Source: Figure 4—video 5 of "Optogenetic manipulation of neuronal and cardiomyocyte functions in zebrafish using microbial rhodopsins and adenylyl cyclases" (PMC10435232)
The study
The authors express light-sensitive microbial proteins in chosen zebrafish cells (hindbrain reticulospinal V2a neurons or heart muscle cells) with the Gal4-UAS system, give light, and record tail movements or heartbeats.

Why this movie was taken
It belongs to a set comparing channelrhodopsins in cardiomyocytes. The larva is Tg(myl7:GAL4FF);Tg(UAS:CoChR-tdTomato), 4 days post fertilization, from a line lacking melanophores, embedded in agarose after brief anaesthesia and left 20 min to recover. CoChR is a light-gated cation channel from an alga, fused to the red marker tdTomato; the view is greyscale, so the marker is not shown in colour. A patch covering the entire heart (0.17 × 0.25 mm) gets 470 nm light for 100 ms; the standard intensity was 0.5 mW/mm². A blue circle marks the stimulation. One panel, filmed with an infrared camera (67 fps in the methods). The printed clock runs from −1.983 s to 4.833 s; zero is presumably light onset, though this is not stated. No scale bar is given.

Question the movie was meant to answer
Does a brief light pulse on a heart expressing CoChR change its beating, and if so how, when and for how long?

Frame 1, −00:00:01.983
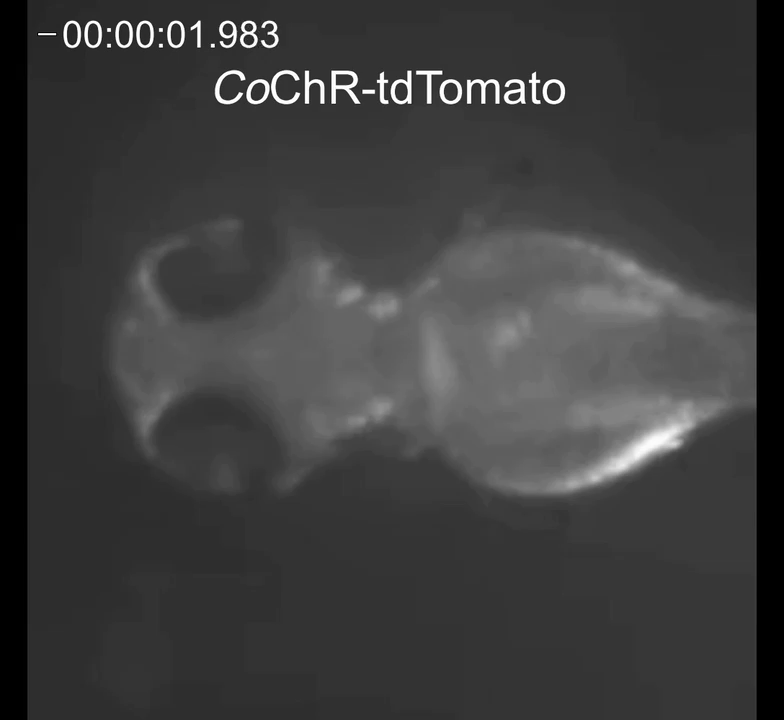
The larval heart, two chambers in series just ahead of the yolk, is about to have its rhythm challenged by a depolarising current. In larvae of this age, pacemaker cells where the veins enter the atrium fire some two to four times a second (about 4 Hz in PMC8771564; 120–180 beats a minute in PMC5100939). Gap junctions carry each action potential through the atrium, then after a delay at the atrioventricular canal into the ventricle, and calcium entry makes each chamber contract in turn.

Here the myl7 driver should place CoChR in the cardiomyocytes of both chambers. Blue light would open this channel and let cations in, depolarising the whole heart at once instead of as a travelling wave. That could trigger an extra beat, or, if depolarisation lasts, hold sodium and calcium channels inactivated so that the pacemaker's next signals fail.

The frame falls almost two seconds before zero and carries no stimulation mark, so the heart should be under its own pacemaker. The eyes and swollen yolk region place it in the narrow midline region between head and yolk, probably in the tissue just ahead of the pale transverse band there, although the chamber walls are not resolved in this infrared view. A single still cannot show beating; the coming pre-light frames must supply that baseline.

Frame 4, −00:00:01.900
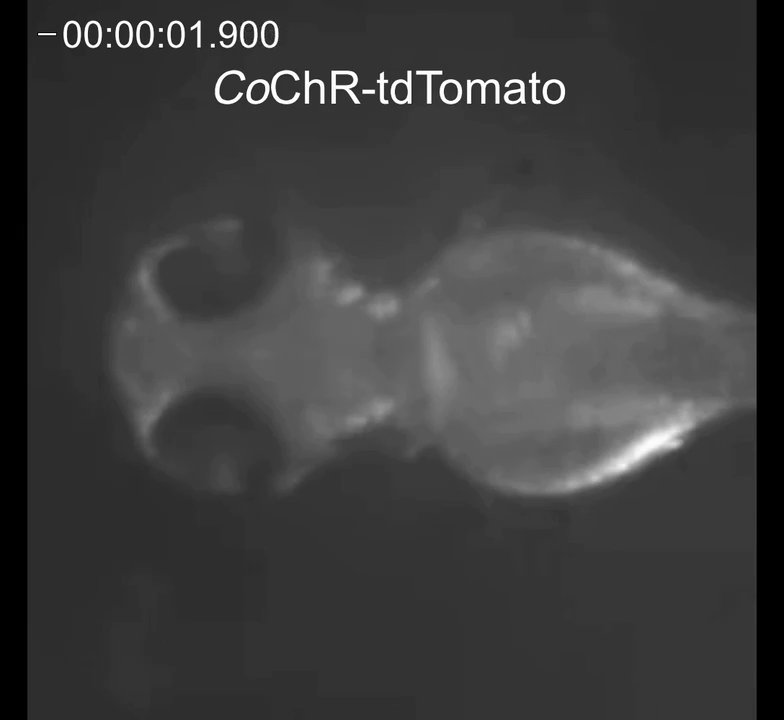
The heart is moving through the slow part of its cycle, probably refilling before the next contraction. Over these 83 ms the midline throat tissue, where the front of the heart should lie, brightens by about 2%, several times the flicker elsewhere in the body, while the tissue nearer the pale band dims very slightly. Blood entering a chamber, or a chamber wall shifting under the skin, changes how much infrared light the tissue scatters, so brightness can report beating even though no wall is visible.

The interval is far shorter than a cycle, so it gives no rate. The stillness of the eyes, jaw region and yolk margin tells us that the larva is not struggling in the agarose, so rhythmic change confined to the heart region can be attributed to beating. No light mark has appeared, so CoChR should still be closed.

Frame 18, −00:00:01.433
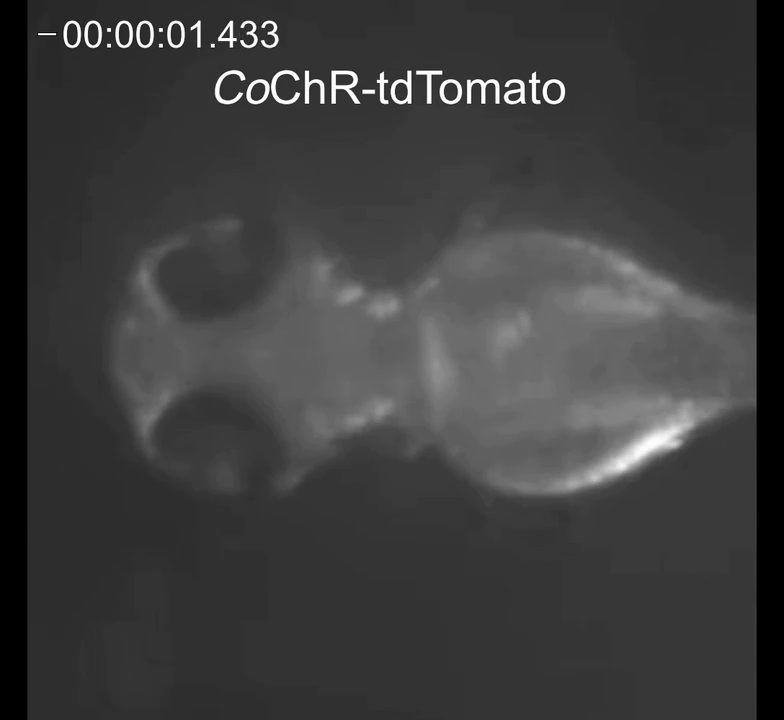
The heart is beating under its own pacemaker, and two beats fall in this interval. The front part of the heart, in the midline toward the head, brightens gradually and then dims abruptly at about −1.80 s and again at about −1.53 s. The rear part, next to the pale band, brightens as the front dims and then fades as the front recovers. This opposition is what two chambers in series would give as blood passes between them, so the front is probably the ventricle and the rear probably the atrium, though their outlines are not resolved.

The abrupt change probably marks contraction and the slow one refilling, but brightness alone cannot prove which chamber is full. Two beats about 270 ms apart suggest close to four a second. The eyes and body outline stay fixed, and no light mark appears, so CoChR should remain closed.

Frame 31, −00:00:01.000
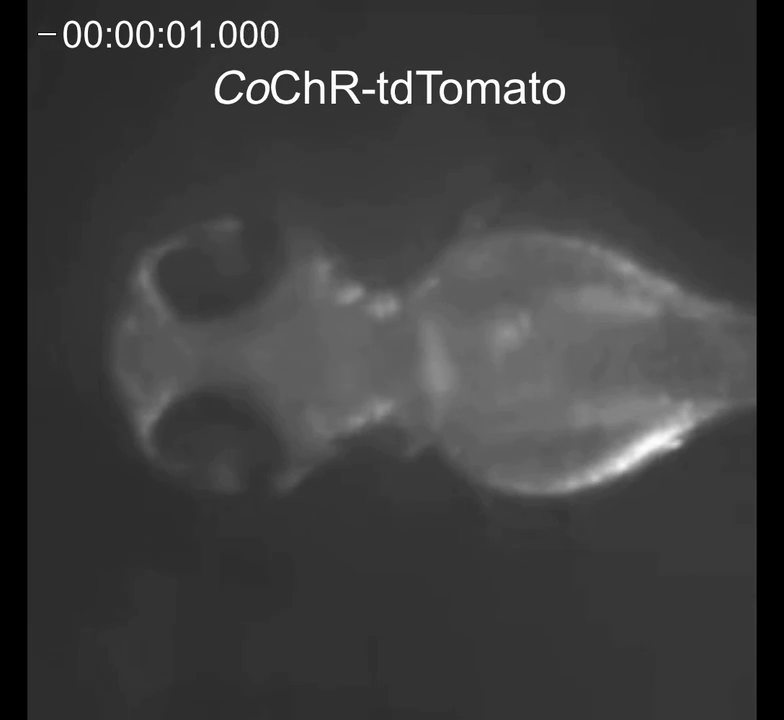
The heart keeps its spontaneous rhythm. Its front part dims abruptly at about −1.23 s, some 300 ms after the previous beat, refills to its brightest by −1.03 s, and is starting to dim again as the interval ends. The rear part and the pale band brighten as the front dims, so the band takes part in the heartbeat, probably as tissue pushed or lit differently when the chambers exchange blood.

The spacing so far, about 270 to 300 ms, means between three and four beats a second. The regular slow refilling and quick switch fit pacemaker cells drifting to threshold and the impulse then sweeping through the muscle. The eyes and yolk outline stay put, which argues against body movement as the cause. No light mark is present, so CoChR should be closed.

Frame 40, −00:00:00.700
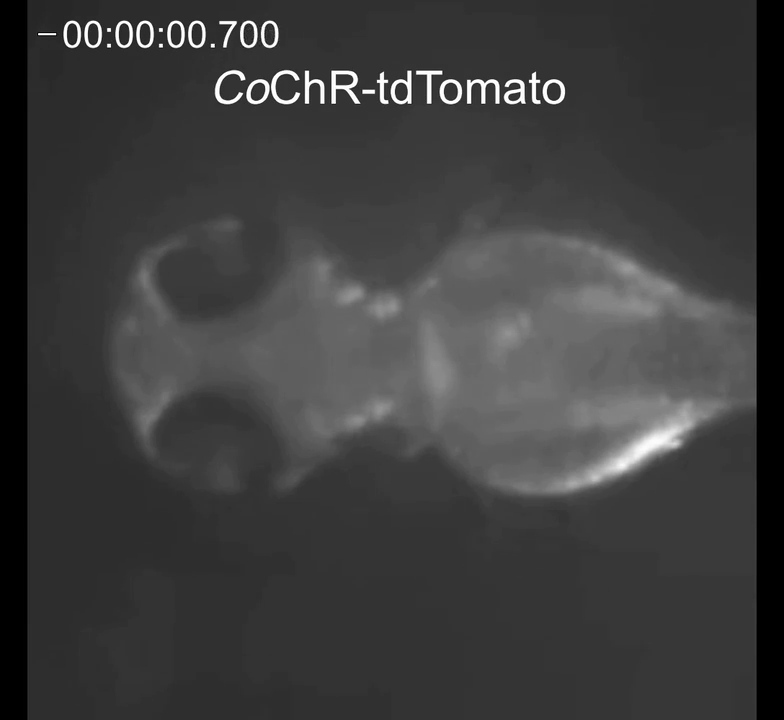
The heart completes two more spontaneous switches, near −0.97 s and −0.73 s. Each time the front part dims abruptly and the rear part and pale band brighten, then the two drift back. Five beats since −1.80 s, spaced 230 to 300 ms apart, put the rate at nearly four a second, which is close to rates reported for larvae of this age (about 4 Hz in PMC8771564).

Such regularity fits pacemaker cells drifting to threshold on schedule, with each impulse emptying chambers that then refill. Which state of brightness is filled and which contracted remains an inference, since no chamber outline is resolved. The eyes, jaw and yolk margin hold still, so body movement is an unlikely cause. With no light mark yet, this is the rhythm CoChR activation would have to disturb.

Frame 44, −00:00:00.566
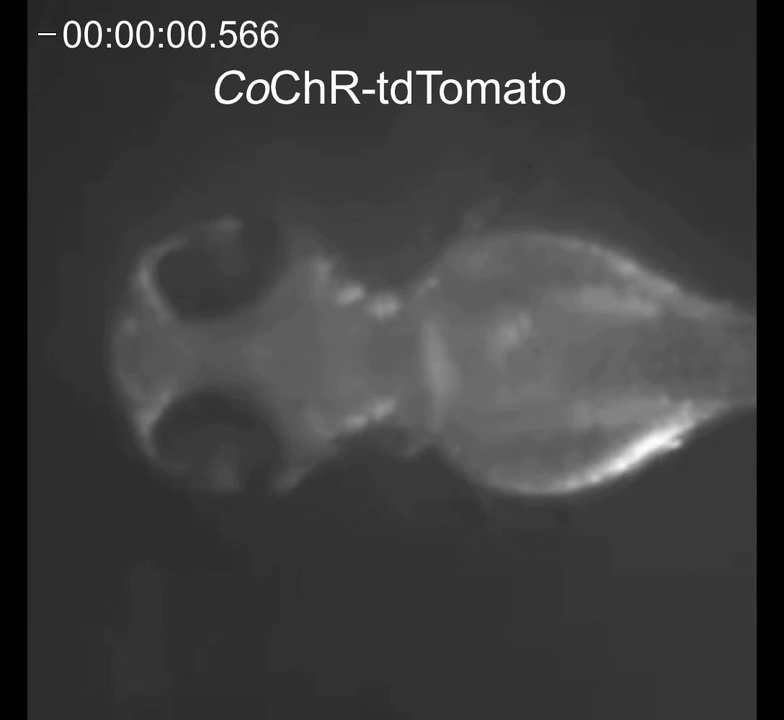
The heart is recovering from its last beat. Over these 134 ms the front part brightens steadily by about 4% while the rear part dims by about the same amount, and the pale band dims with the rear. If brightness follows blood volume, the atrium is passing blood forward into the ventricle, which would be relaxing as calcium is pumped back out of its cytosol.

The interval covers half a cycle and includes no new contraction, as expected at nearly four beats a second. The reverse reading, with a brighter chamber being a contracted one, cannot be excluded because neither wall is resolved. The eyes, jaw and yolk margin hold still, and no light mark is present, so this is still the spontaneous rhythm, with CoChR presumably closed.

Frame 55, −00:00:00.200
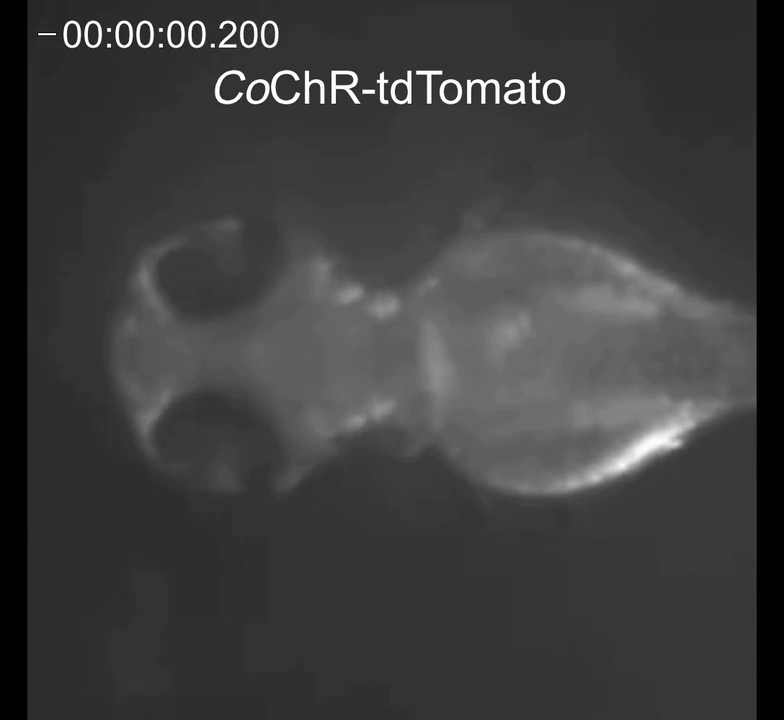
The heart makes two beats in this interval, switching at about −0.43 s and again at about −0.20 s. Each time the front part dims abruptly and the rear part and pale band begin to brighten. Seven pre-light beats now span 1.6 s, a mean interval of 267 ms or about 3.75 beats a second, with single intervals from 230 to 300 ms. The head and yolk outline do not move.

With no light mark yet, CoChR should still be closed. If zero is light onset, the pulse will arrive about 200 ms after the beat just beginning, late in the cycle, with the next beat due at roughly 0.07 s. In other hearts, a depolarising pulse given to recovered muscle can trigger an early beat, while one given during the action potential meets refractory cells and may instead prolong it. Here the muscle should by then be largely recovered.

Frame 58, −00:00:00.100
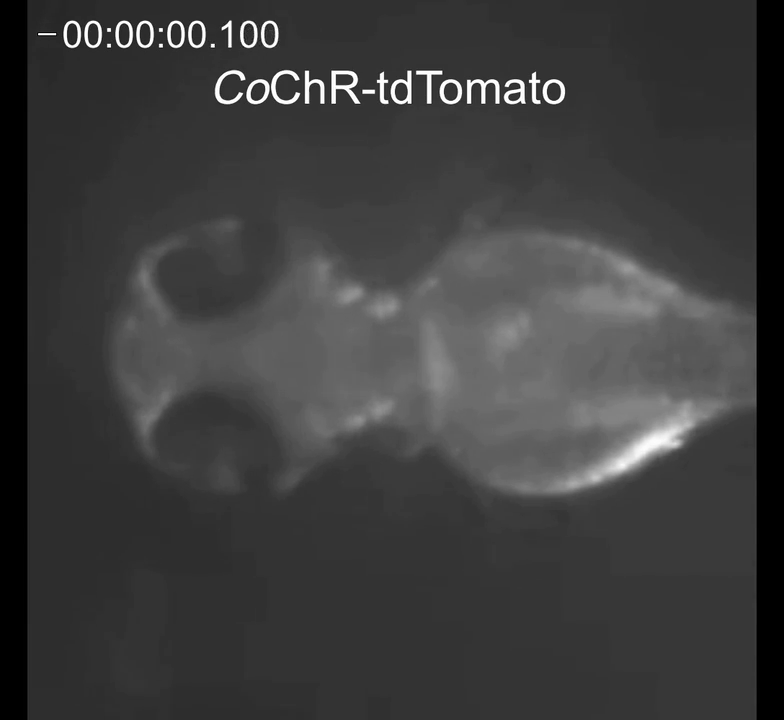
The heart is in the early part of its cycle, just after a contraction. The front part stays at its dimmest throughout these 100 ms while the rear part brightens by about 3%, as it did after earlier beats; the pale band brightened first and is already fading. If the front is the ventricle, it has probably just emptied and the atrium is filling behind it.

The eyes, jaw and yolk margin stay fixed, and no light mark is present, so CoChR should still be closed and the pacemaker in charge. The baseline is therefore a heart beating regularly at about 3.75 times a second, with both parts taking part in every cycle. If zero is light onset, the pulse will reach it as the chambers exchange blood again, before the next scheduled beat. A missing or displaced switch would be a clear response.

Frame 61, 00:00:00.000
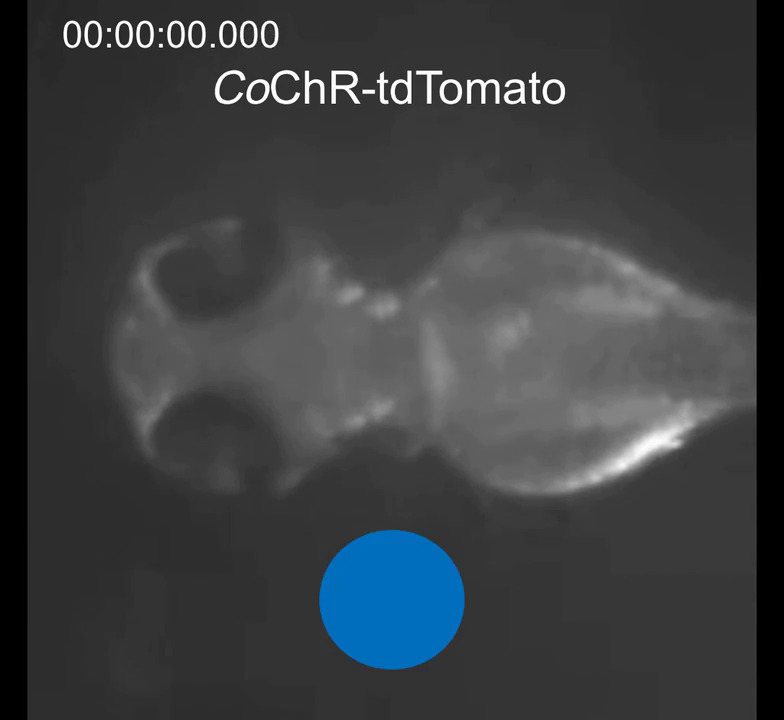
The cardiomyocytes are now receiving the light: the stimulation mark appears at zero and was absent 33 ms earlier, so zero is indeed light onset. The mark lies in the agarose beside the larva, so it tells when the light is on, not where it falls; the lit patch covers the heart.

The pulse arrives late in the cycle, about 200 ms after the last beat and roughly 70 ms before the next is due. In the past 100 ms the rear part of the heart has faded and the front part has begun to brighten, but only partly, as if its refilling were not yet complete. The muscle should by now be largely excitable again.

CoChR should open within milliseconds (4–5 ms to peak current in zebrafish motor neurons, PMC7170653), and the inward current should depolarise atrium and ventricle almost together, bypassing the atrioventricular delay. None of this electrical step is visible here. Contraction follows only after calcium has risen and the filaments have begun to shorten, so no mechanical response is expected in this frame.

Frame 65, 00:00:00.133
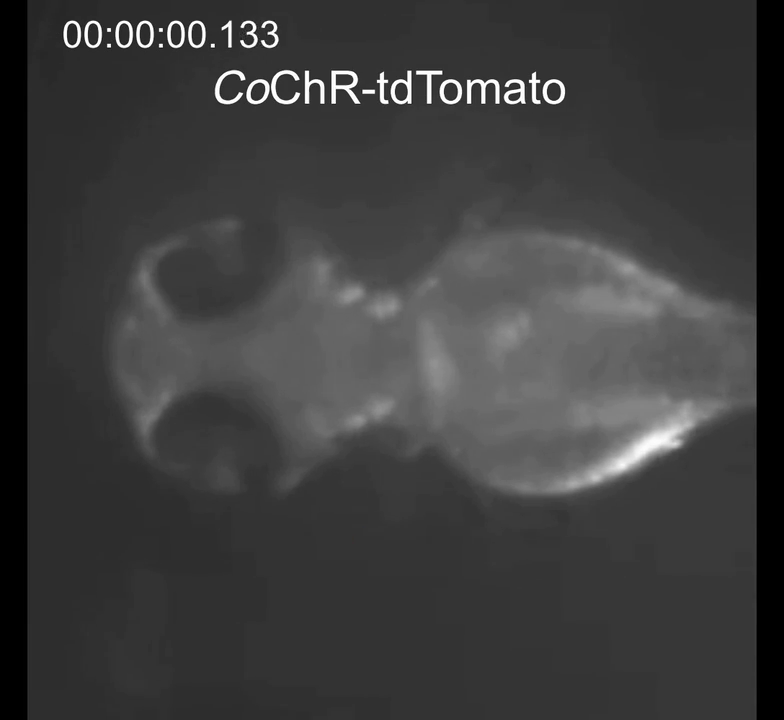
The heart beats once during the pulse. The pale band brightens by 0.033 s, the front part dims at 0.067 s, and the rear part is bright by 0.100 s, the pattern of earlier beats. This switch comes about 267 ms after the last one, just when the pacemaker's own beat was due, so it may be a spontaneous beat, a light-triggered one, or both coinciding. The front part had recovered only to about half its usual brightness beforehand, which hints that contraction caught it incompletely refilled, but one beat cannot prove a forced contraction.

The stimulation mark is present through 0.100 s and gone by 0.133 s, consistent with the stated 100 ms. In zebrafish motor neurons CoChR closes with a time constant of about 12 to 20 ms (PMC7170653), so most channels should already be closed or closing. If the action potential was prolonged by the cation current, the muscle could stay depolarised longer than the channel stays open. Whether the next beat, due near 0.33 s, arrives will test this.

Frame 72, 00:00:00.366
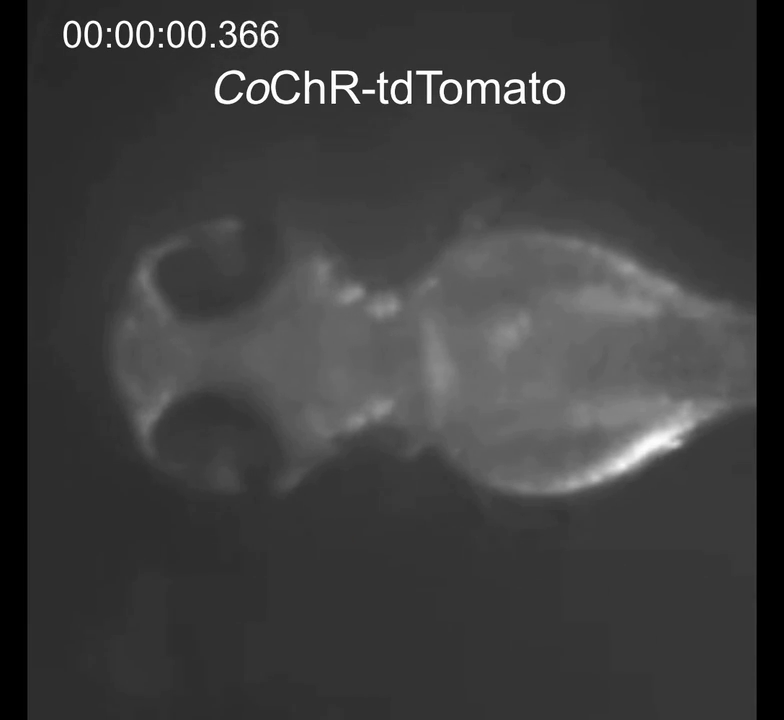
The heart is relaxing slowly after the beat during the pulse, and its next beat is just becoming overdue. The front part stays dim until about 0.17 s and then brightens slowly, while the rear part and the pale band fade. No new switch has occurred by 0.366 s, 300 ms after the last, although one was due at about 0.33 s. Single intervals before the light reached 300 ms, so a beat is late but not yet certainly missed.

If a pause is beginning, it comes more than 200 ms after the light ended, when CoChR itself should have closed. The forced depolarisation may have left sodium and calcium channels incompletely recovered, so that the pacemaker's next impulse fails to spread. Alternatively, it may have reset the pacemaker cells, which would then need extra time to reach threshold again.

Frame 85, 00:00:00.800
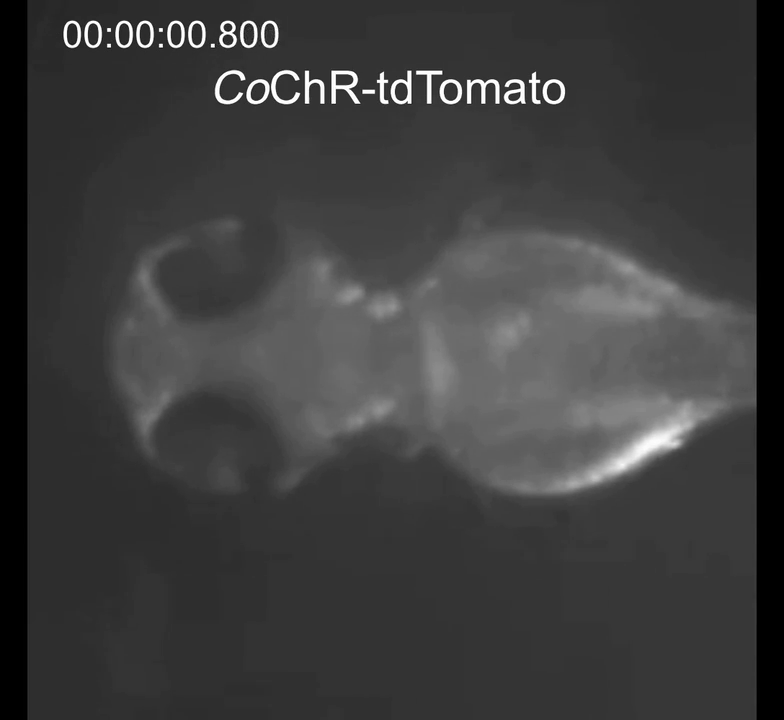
The heart pauses briefly and then starts again. From about 0.37 to 0.57 s its front and rear parts hold nearly still, the front bright and the rear and band dim, with less change than in any stretch of that length before the light. At 0.633 s the front dims abruptly and the rear brightens, a beat of ordinary size, and by 0.800 s the front has refilled. The gap since the previous beat is about 570 ms, just over two normal cycles, so one beat has been dropped.

Both parts are still together, so this is not simply a block between atrium and ventricle. Either no pacemaker impulse was launched or the whole muscle was unable to respond to it. The new beat falls close to where the second pacemaker impulse would have come, which would fit one failed impulse with the pacemaker running on, but a reset pacemaker could give a similar delay. The chambers wait in the state that normally precedes a beat, which favours relaxed, filled muscle over a sustained contraction, though the view cannot settle it.

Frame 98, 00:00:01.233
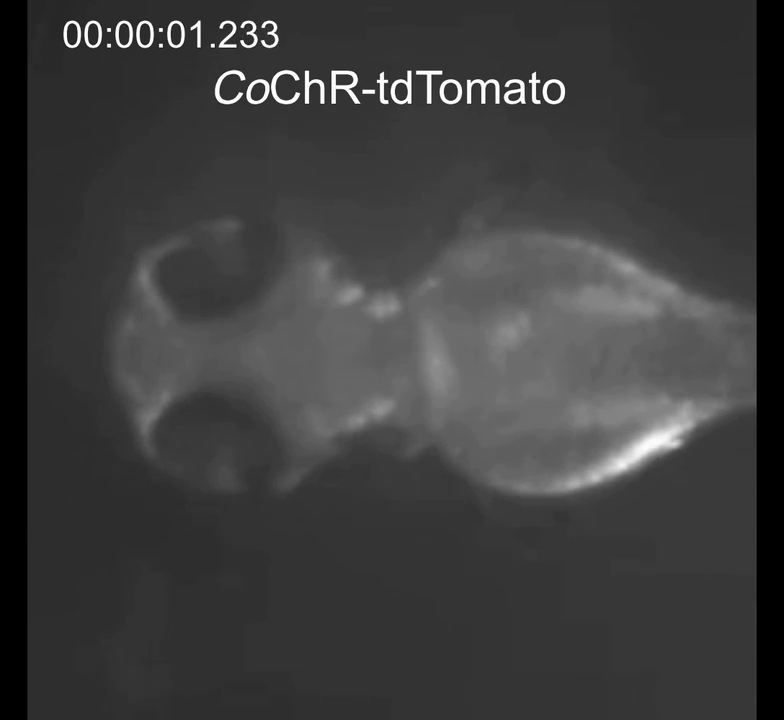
The heart is beating regularly again. The front part dims abruptly at about 0.90 s and again at 1.20 s, with the rear part brightening each time, and refills between. With the beat at 0.633 s, the intervals are about 270 and 300 ms, within the range seen before the light, so the rate recovers at once, without a gradual build-up.

Such prompt recovery, with full-sized changes in both parts, means that the pacemaker is reaching threshold on time and impulses are again spreading through the muscle. It suggests that the brief cation load had no lasting effect on ion balance or calcium handling large enough to slow the heart. A short-lived electrical effect, either inactivated channels in the muscle or a reset of the pacemaker, is the simpler explanation for a single dropped beat; voltage imaging would be needed to tell these apart.

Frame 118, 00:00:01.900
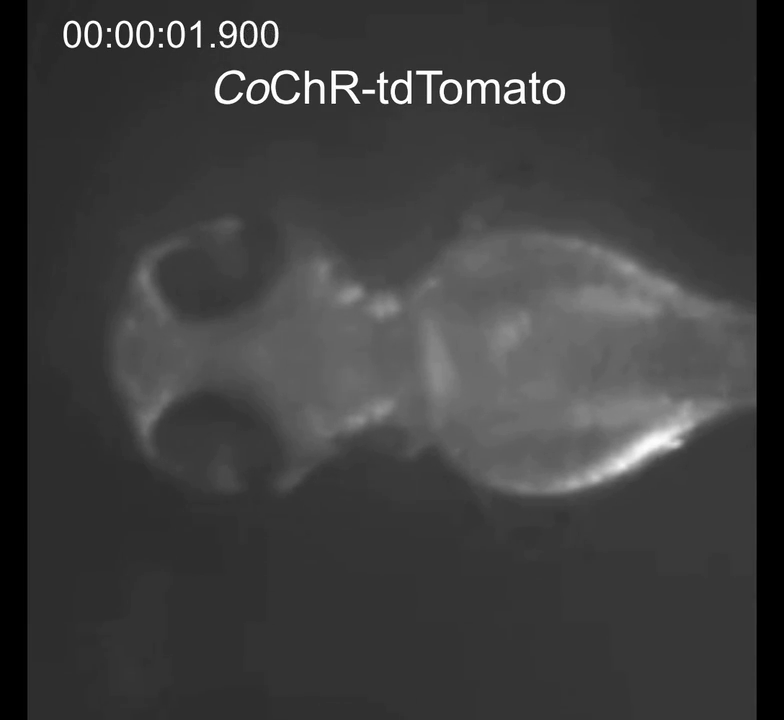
The heart holds its recovered rhythm, with beats at about 1.43 and 1.70 s and the front part refilling again by 1.900 s. The intervals, about 230 and 270 ms, match those before the light, and front and rear continue to change in opposition, so both chambers probably take part in every cycle.

The larva does not struggle. A gap of one beat would interrupt blood flow for only about half a second, and zebrafish this young can obtain oxygen by diffusion from the water (PMC7838705), so it should cost the animal little.

With the light off for 1.8 s, no slowing or irregularity remains beyond the spread seen before the pulse. This fits a brief disturbance of excitability that ended before the first beat at 0.633 s.

